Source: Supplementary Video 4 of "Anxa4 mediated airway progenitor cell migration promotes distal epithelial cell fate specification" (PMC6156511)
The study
The authors combine live imaging of cultured mouse embryonic lungs, mouse genetics and lung endoderm culture to examine how airway epithelial progenitor cells behave during airway bud formation, and test what FGFR2, ERK1/2 signalling and the calcium-dependent phospholipid-binding protein Annexin A4 (Anxa4) do in it.

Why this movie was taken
It is the Anxa4 conditional knockout (label Anxa4 cKO), to be compared with a control in a separate movie. Genotype Shh-CreER/+; Anxa4 F/F; Rosa26-mTmG; one tamoxifen dose at E9.5 gives mosaic membrane GFP (green) in airway epithelial cells, used to trace individual cells; unlabelled cells are not visible. The field is the bud tip of the first lateral branch of the right caudal lobe (RCd.L1) of an E12.5 lung explant in agarose, by two-photon microscopy. Single panel; one stack every 10 min for 5 h (31 frames; clock in h:min). Stacks were 25 sections 5 µm apart; whether a section or projection is shown is not stated. No scale bar.

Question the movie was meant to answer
How do labelled epithelial cells, and the bud they belong to, behave over 5 h when Anxa4 is deleted?

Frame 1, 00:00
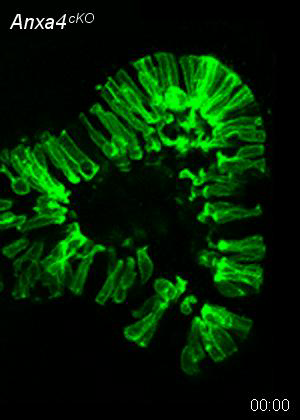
The epithelium at the tip of this E12.5 airway bud is a single layer of tall progenitor cells wrapped around a fluid-filled lumen. Their apical ends face the dark cavity, and their basal ends face a basement membrane and mesenchyme that carry no label here. In the developing lung, mesenchymal FGF10 activates epithelial FGFR2 and ERK1/2, and buds form through proliferation, cell shape change and cell movement. Anxa4 binds membrane phospholipids when calcium rises, so it could link signalling to the membrane or cortex during movement. The test is whether cells lacking it still rearrange and extend the bud.

At the start, the layer is intact and polarised. Membrane GFP outlines slender cells that span the wall and fan out around the dome, with broad basal ends and crowded, brightly labelled apical ends. A few rounded profiles lie near the lumen, including a bright one under the dome; these are probably cells rounding for mitosis, which in such epithelia happens apically, though shape alone cannot prove it. The gaps are most likely unlabelled neighbours. GFP reports Cre recombination at the reporter, so Anxa4 loss in each GFP-positive cell is likely but not shown directly, and unlabelled cells may retain it.

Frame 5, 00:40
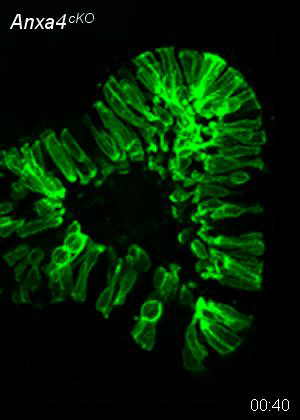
Progenitors lacking Anxa4 (as far as GFP reports it) still enter and complete division while the wall around them holds together. In the wall across the lumen from the dome, a spindle-shaped cell at the apical surface becomes a sphere by 00:10, stays round at 00:20, and is replaced by two abutting profiles at 00:30 and 00:40. This strengthens the earlier mitosis reading. Cortical tension and osmotic swelling typically drive such rounding. Two round cells side by side near the stalk at 00:40 may be another fresh pair. Round profiles deeper in the wall, including one that appears on the distal flank at 00:30 and is oval by 00:40, are less certain, because they lie away from the lumen.

Labelled apical ends increasingly crowd the distal side of the lumen, possibly through apical rearrangement, though a small focal shift could also bring them into view. Most tall cells keep their places and the dome's basal outline barely advances, so 40 min is too short to judge bud extension.

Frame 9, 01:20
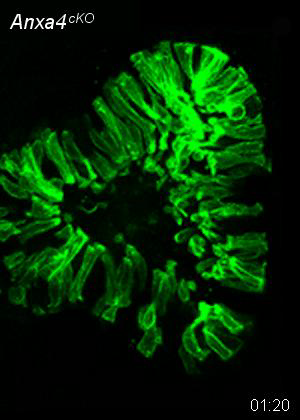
Progenitors likely to lack Anxa4 still lose their rounded shape and return to a tall form. The pair of round cells near the stalk flattens from 00:50 to 01:00, and by 01:10 slender profiles stretch from the lumen into the wall there. This fits daughters re-elongating after mitosis, though neither cell's division was seen. The round cell deep in the wall across the lumen stays spherical to 01:00. By 01:10 two ovals, one bright and one dimmer, lie side by side in its place, and both are narrow at 01:20. This could be a division in the middle of the wall, but a neighbour hidden beside the sphere would look the same. Another sphere forms in the distal shoulder by 01:10, again away from the lumen.

The dome's basal surface edges outward by about a seventh of a cell height, and its distance from the small fan of cells at the far end of the distal flank grows by a little more. Most tall cells keep their neighbours. Apical membranes pack into a denser band beneath the dome, perhaps through narrowing apices, although the whole field brightens by about a third at 01:10 and exaggerates this. So far, shape turnover exceeds detectable rearrangement.

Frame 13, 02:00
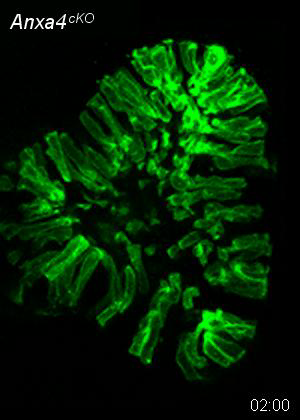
The bud's epithelium keeps its single-layered form while its lumen narrows in this view. From 01:40, small membrane-GFP profiles appear within much of the formerly dark cavity, and by 02:00 they are scattered across it. They are most likely apical ends of cells seen end-on as the optical section nears the lumen's roof or floor. Real lumen narrowing, through fluid loss or wall thickening, is possible, but the bud's basal outline does not shrink, so neither collapse nor cell shedding can be inferred.

Labelled progenitors keep changing shape. On the distal side of the lumen, a cell becomes a clear sphere by 01:50 and stays round at 02:00, in the apical position expected for mitosis, though no division is seen yet. Across the lumen, the stacked spindle-shaped profiles give way to slender, side-by-side cells. The distal-shoulder sphere is gone by 01:30 without a visible pair, so its identity remains unresolved.

The bud broadens across its tip: the dome and the small fan at the other end of the distal flank move apart by about a quarter of a cell height, while the flank between them advances less.

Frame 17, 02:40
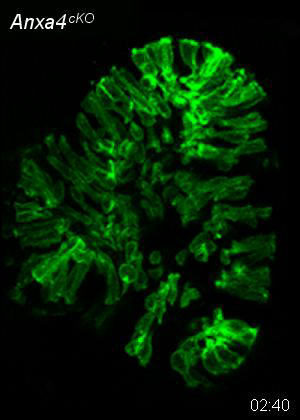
Progenitors likely to lack Anxa4 keep rounding and re-elongating while the bud tip broadens slowly. In the dome wall, a round cell at 02:10 is followed at 02:20 by two touching round profiles, still stacked at 02:40. This could be a division, although it lies away from the lumen, and a neighbour entering the optical section would look similar. The apical sphere noted at 02:00 shrinks from view without a clear pair, so its division remains unproven.

On the distal flank, a cell shows a swollen, spherical body deep in the wall, joined to a narrow apical process at 02:20 and 02:30, before fading by 02:40. This fits a nucleus-filled body in a tall pseudostratified cell, so deep spheres need not be mitotic. A bulging bright cell near the dome's basal surface also becomes slender.

The dome itself barely advances, but the small fan at the far end of the distal flank moves away from it by nearly a fifth of a cell height. End-on profiles fill more of the stalk-side lumen while the outline widens, which favours a changing optical plane over lumen collapse.

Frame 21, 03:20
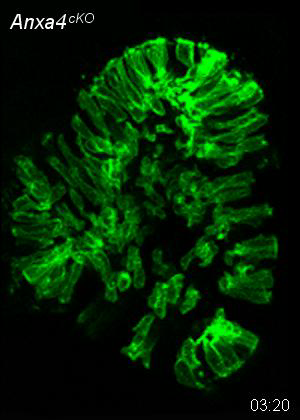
Labelled progenitors on the dome's shoulder return to a slender, wall-spanning form, and the lumen beneath them looks open again. The two stacked round profiles are still there at 02:50, lengthen by 03:00 and are no longer distinct at 03:10. By 03:20 tall cells run as a nearly continuous fan where there had been a gap. This would fit re-elongation after division, but I cannot follow both profiles into separate daughters, and cells entering the optical section may have filled the gap. End-on profiles thin out under the dome by 03:20, further evidence against lumen collapse.

Rounding also reaches the small fan at the far end of the distal flank. A sphere lies at its apical apex at 02:50, and small ring profiles occupy that spot by 03:20, which could be daughters or apices seen end-on. Another rounded cell at its edge, clear at 03:00, narrows by 03:20. In the wall across from the dome, a sphere shrinks into a small bright ring without a visible pair, and neither division nor death can be assigned.

The dome's basal surface does not advance, while the lobe on the stalk side edges outward by about a fifth of a cell height.

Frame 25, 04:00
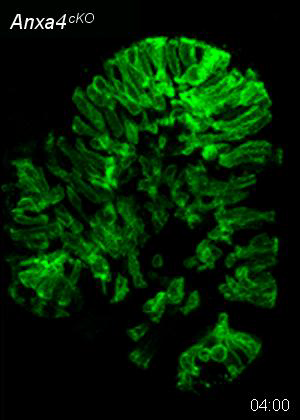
Progenitors likely to lack Anxa4 keep rounding up, and one in the small fan at the far end of the distal flank has probably divided. Where tall, wedge-shaped cells stood at 03:20, a rounded cell appears by 03:30 and is a clear sphere close to the fan's apical apex at 03:40 and 03:50, with a gap opening on its basal side. Two touching round profiles of unequal size lie there at 04:00. The apical position and timing suit mitosis, but the size difference could also mean a neighbour entered the optical section.

In the dome's distal shoulder, a brightly labelled cell bulges near its apical end by 04:00. A nucleus moving apically before division could cause this, though only one time point shows it. Slender profiles now occupy much of a former gap at the tip.

The distal flank lies up to about a tenth of a cell height farther out, with little advance at the dome's top. The stalk-side lobe's basal edge also reaches outward, but its tall fan breaks into short, end-on profiles, so a changing optical plane may explain much of that apparent growth.

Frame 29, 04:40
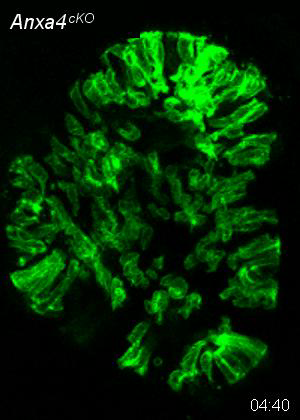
Progenitors likely to lack Anxa4 return from a rounded to a tall form in the small fan at the far end of the distal flank. The two round profiles still touch at 04:10, become side-by-side teardrops attached near the fan's apex at 04:20, and by 04:40 slender cells reach into the gap on their basal side. This restores the fan present from the start and makes the division more likely, although the optical plane may also have shifted.

In the distal shoulder, the bulging cell loses its round outline by 04:20 without visibly dividing. A different cell is a clear sphere near the lumen at 04:30, but the whole field brightens at 04:40 and saturated membrane hides its fate. In the stalk-side lobe a compact, very bright body appears at 04:30 beside irregular membrane, perhaps debris from a dying cell, though GFP cannot show death.

The lumen beneath the dome clears, again arguing against collapse. The stalk-side lobe's tall fan is back by 04:10, and its cells lie about an eighth of a cell height farther out by 04:40. The dome rises by about a tenth of a cell height, so its distance from the distal fan grows by about a fifth. The straight edge on the dome's stalk-side shoulder is the movie's label covering tissue.

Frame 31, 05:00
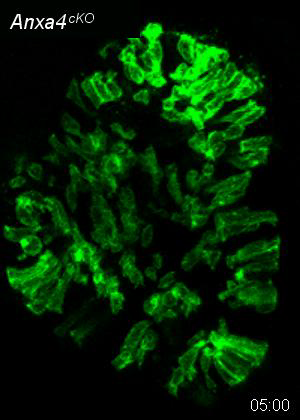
The bud ends the 5 h as an intact, open epithelial sac whose likely Anxa4-deficient progenitors still change shape. The dense cluster in the distal shoulder resolves into slender, side-by-side cells by 05:00, partly because less of its signal is saturated. The sphere that was lost in it leaves no traceable pair, so its division stays unproven. Just below, an oval cell already present at 04:40 is joined by a second oval beside the lumen at 05:00, too late to interpret. In the stalk-side lobe, a cell rounded at 04:50 is a clear sphere at 05:00 with a bright body against it. In the small distal fan, slender cells persist, supporting re-elongation after the probable division.

At the dome's top, one bright cell bulges past its neighbours within 10 min while the surface beside it stays put. This could be a local protrusion, a bleb or a shift in plane, rather than bud growth. The distal flank does not advance, and the dome's fan breaks into shorter profiles, suggesting another plane shift. Since 00:00, however, the dome and the distal fan have moved apart by about one cell height, so the bud has broadened.

Anxa4 loss therefore does not visibly stop shape change, broadening or wall integrity. Whether it slows them needs the control movie.

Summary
The E12.5 airway bud tip is a single layer of tall progenitors, with apical ends facing a fluid-filled lumen and basal ends facing unlabelled mesenchyme. In lung buds, FGF10-FGFR2-ERK signalling drives outgrowth through division, shape change and movement. Membrane GFP marks recombined cells that have probably lost Anxa4. Over 5 h these cells kept rounding and returning to a tall form. One across the lumen rounded at 00:10 and gave two abutting profiles by 00:30. Another, in the small fan at the far end of the distal flank, was a sphere by 03:40, a touching pair at 04:00, two teardrops at 04:20 and slender cells by 04:40. Both are probable divisions. The wall stayed intact. End-on apical profiles crossed the lumen around 02:00 and later thinned, best explained by a shifting optical plane.

The bud broadened more than it advanced. The dome and the distal fan hardly separated in the first 40 min, then moved apart steadily, by about 19% or one cell height in all. The flank between them advanced by about a third of a cell height. Plane change limits these measures, and the movie's label hides part of the dome late on.

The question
The movie answers the question partly. Labelled, likely Anxa4-deficient progenitors still round, re-elongate and probably divide (00:10–00:40 and 03:30–04:40), while the epithelium remains a coherent sac that broadens. Along the distal half, labelled groups and the gaps between them keep nearly the same order and position, and I saw no long-range movement. In the companion control movie the corresponding dome and fan separate by about 31% in the same time, and one gap in its distal flank closes in the first 2 h. This fits slower broadening without Anxa4, but it is one bud each, with different starting shapes and shifting planes, and the control also keeps most of its labelled groups in order. A real difference in motility or extension needs several buds and cells tracked in 3D.

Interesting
First, spheres appeared deep in the wall, as in the distal shoulder at 01:10–01:20, and vanished without a visible pair. They could be non-apical mitoses or bulging nuclei. The 02:20–02:30 cell with an apical process favours nuclei, while the mid-wall cell across the lumen, with two ovals by 01:10, leaves division open. Confidence is low. A live histone reporter, with phospho-histone H3 staining, would separate these.

Second, the dome and the distal fan, each with cells converging on a narrow apical point from 00:00, move apart across a flatter flank. This could be an early stage of tip splitting, or an oblique section through two existing buds. In mammary tips, splitting involves local repression of the cell cycle (PMC10300433). Confidence is low to moderate. Longer 3D imaging, with a cell-cycle reporter comparing flank and tips, would test it.

Third, labelled cells on the distal flank sit in side-by-side groups separated by gaps that persist from 00:00 to 05:00. This could reflect limited mixing or cohesive clones. Confidence is high for the pattern and low for the cause. Sparse multicolour clones, tracked in 3D in control and mutant buds with Anxa4 staining, would test it.

